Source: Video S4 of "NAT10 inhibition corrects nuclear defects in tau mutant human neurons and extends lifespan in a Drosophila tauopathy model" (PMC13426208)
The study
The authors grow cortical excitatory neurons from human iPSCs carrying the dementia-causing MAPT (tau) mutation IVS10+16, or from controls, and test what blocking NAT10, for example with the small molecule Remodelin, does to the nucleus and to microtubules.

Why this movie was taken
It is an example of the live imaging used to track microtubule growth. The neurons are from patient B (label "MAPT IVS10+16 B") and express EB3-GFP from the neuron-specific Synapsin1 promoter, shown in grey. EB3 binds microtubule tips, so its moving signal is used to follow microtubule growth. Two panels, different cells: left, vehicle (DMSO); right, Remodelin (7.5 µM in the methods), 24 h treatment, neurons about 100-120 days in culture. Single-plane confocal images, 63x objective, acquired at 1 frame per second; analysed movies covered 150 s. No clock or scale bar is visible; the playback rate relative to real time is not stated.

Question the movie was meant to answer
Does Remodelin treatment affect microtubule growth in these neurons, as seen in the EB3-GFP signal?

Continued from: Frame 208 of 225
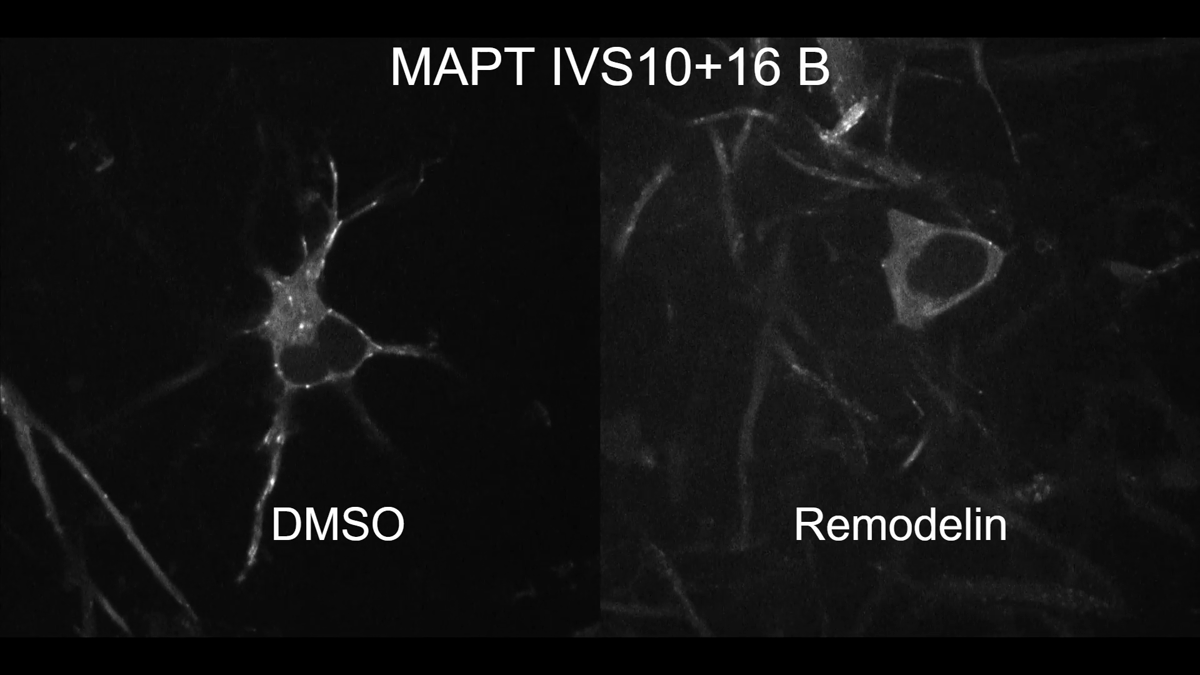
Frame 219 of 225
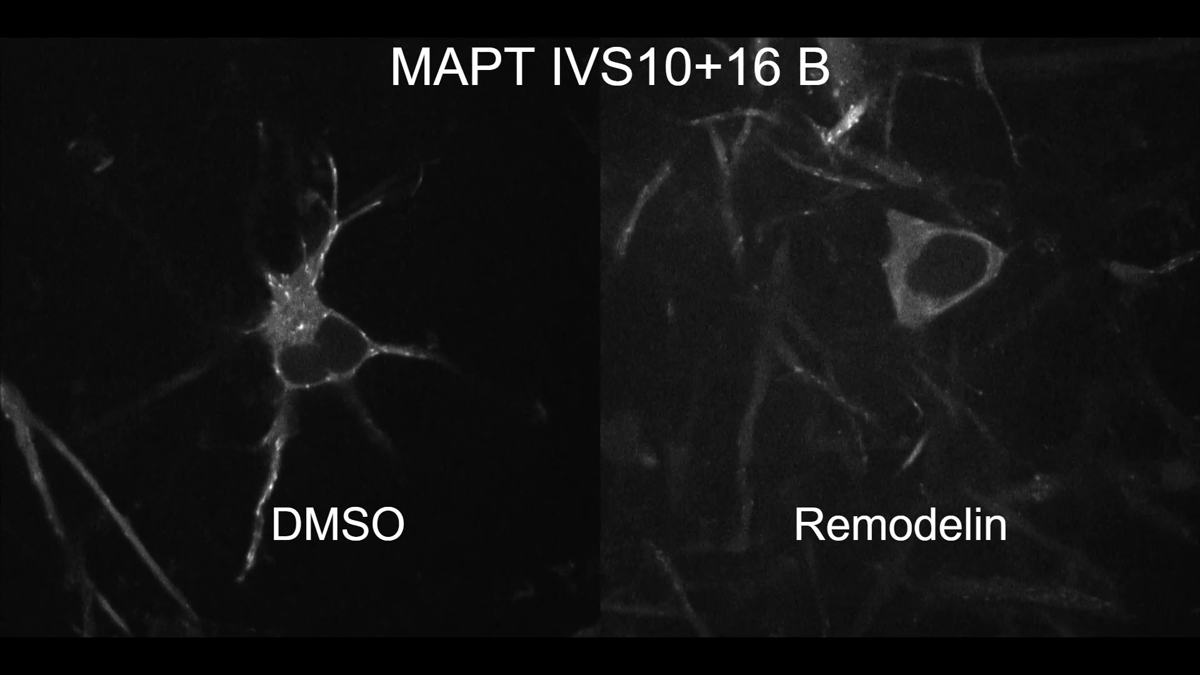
The vehicle-treated neuron sends a third bout of microtubule growth to the corner of its cytoplasm beside the large process. EB3 first brightens there as one or two spots, then becomes a small fan of short streaks pointing toward the edge and its spikes. The comet followed through the deep cytoplasm is advancing into the same region behind them. The perinuclear core stays in place. Ends radiating from an organising site toward changing parts of the cortex would explain this, but the first streaks of the fan cannot be traced back to the core, so growth starting locally contributes as well or instead.

In the long neurite, the brightest bead keeps moving outward. At its base, one of the paired spots weakens where it had stopped, while the other lengthens along the neurite and moves on, so arrest there is not general. The nuclear rim puncta and the shallow indentation persist.

The Remodelin-treated cell body keeps diffuse EB3, faint edge puncta and its nuclear outline. It has shown fewer and slower moving spots throughout, although expression and focus could contribute to that.

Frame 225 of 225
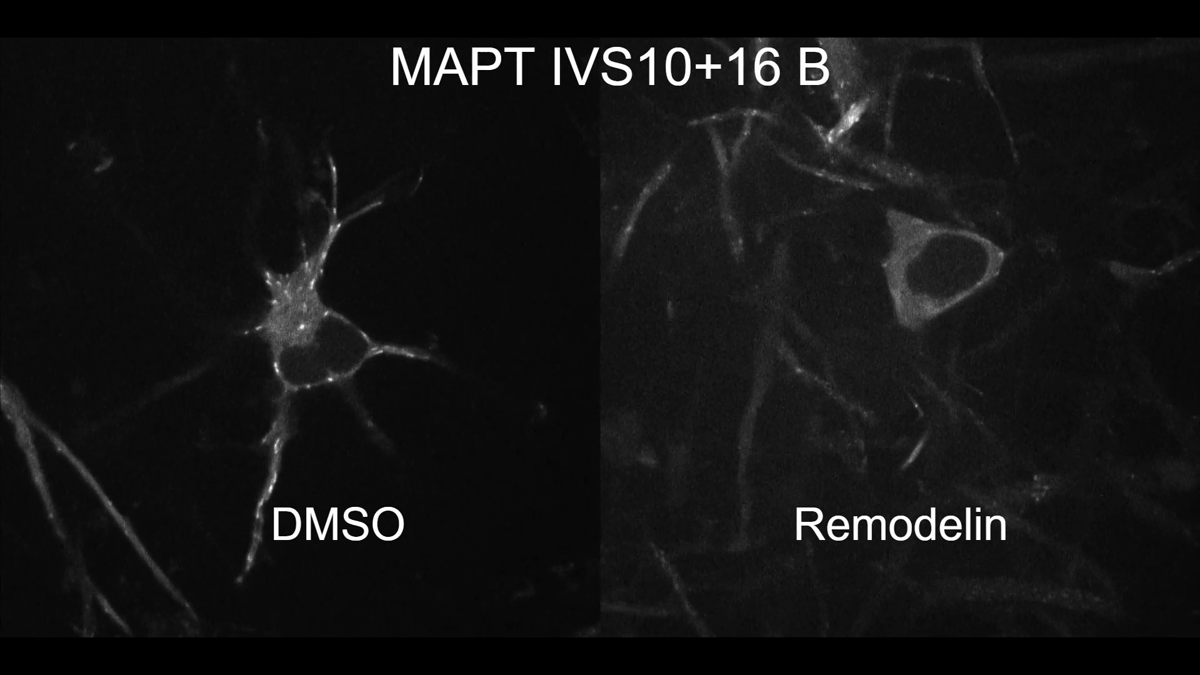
The vehicle-treated neuron keeps renewing microtubule growth at its edges as the third bout disperses. EB3 streaks in the corner beside the large process separate into fewer, smaller ones, with the deep comet still approaching behind them, while distinct puncta show at the base of the faint process, reaching slightly past the cell body. The perinuclear core has held its place from the first frame to the last, and several ends have been followed away from its side, so an organising site is the best reading, though still unmarked. EB3 also brightens on the nuclear rim near the long neurite, and short streaks continue outward from that neurite's base. The nuclear indentation persists, shallower than at the start.

The Remodelin-treated cell body remains diffuse, with faint edge puncta and an unchanged nucleus. Over the whole movie it shows roughly a quarter as many directed EB3 runs per area of cytoplasm as the vehicle-treated neuron, and those it has move at about half the speed or less. Neurites in the same field, however, carry comets nearly as fast as the vehicle's. Two cells with different expression and focus cannot establish a drug effect; comet tracks from many neurons would be needed.

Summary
Human neurons extend microtubules mainly at plus ends, where EB3 binds fresh lattice, so EB3-GFP marks growing tips. No clock is shown, but the 225 frames hold 150 distinct images. At one image per second this fits the 150 s analysed, so three frames are probably about 2 s.

The vehicle-treated neuron kept its shape while EB3 comets travelled through it. In the long neurite they all moved away from the cell body, at about half a nuclear length per minute, many for 30 s or more. In the large process most moved outward but one came back (145-195). A perinuclear EB3 core held its place from frame 1 to 225. Ends were followed from its side to the nuclear indentation (54-67), the near nuclear rim (91-129) and, twice in succession, the upper rim (121-166, 144-184). Growth reached the cell edge in bouts: at the faint process (102-145, again 159-184), then the corner beside the large process (208-219). A few rim spots did not move. The nuclear indentation deepened early, while an EB3 spot sat at its tip (9-34), then became shallower.

The Remodelin-treated cell body stayed mostly diffuse. A few puncta crept slowly (frames 1-73, 62-135, 133-214), and its rounder nucleus did not change.

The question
The movie answers only partly. The same tracking finds 39 directed EB3 runs in the vehicle cytoplasm and 14 in the Remodelin cytoplasm, roughly a quarter as many per area. Runs followed individually moved at about half the vehicle speed or less, if both panels share one scale. Growth is not abolished: a neurite above the treated cell, whose owner is unknown, carries comets nearly as fast as those in the vehicle's long neurite. The treated cell is dimmer and noisier, which hides weak comets. In the study's companion movies, cell bodies also range from diffuse to punctate, and in the mutation-corrected pair the Remodelin cell is the more punctate one. With one cell per condition, fewer and slower runs describe this cell; a drug effect is not established.

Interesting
1. Ends repeatedly leave a fixed EB3 core (54-67, 91-129, 121-166, 144-184). It could be an active centrosome, notable because centrosomal nucleation declines as neurons mature (PMC4947180), or Golgi, a source of comets in fly neurons (PMC7394546). The fixed position and outward runs are fairly certain; the identity, and nucleation rather than regrowth, are guesses. Test: label pericentrin, γ-tubulin and Golgi, track comets in fast volumes, and watch regrowth after nocodazole washout.

2. The nuclear indentation is deepest while an EB3 spot sits at its tip (9-34), about 20% of nuclear length, and recedes after the spot goes, to about 14% by the end. A later end reaching it (54-67) did not deepen it. Tau-mutant neurons of this type have microtubule-dependent nuclear folds, present in about 40% of IVS10+16 cells (PMC6335264). The timing is moderately certain, since the spot itself and focus affect the outline; the cause is unknown. Test: image lamin and EB3 in 3D while depolymerising microtubules.

3. Growth is only outward in the long neurite but mixed in the large process. In other human iPSC-derived neurons axons grow one way and dendrites both ways (PMC11699562), so these may be axon and dendrite. The directions are fairly certain, the identities guesses. Test: stain the same cell for an axon-initial-segment marker and MAP2.

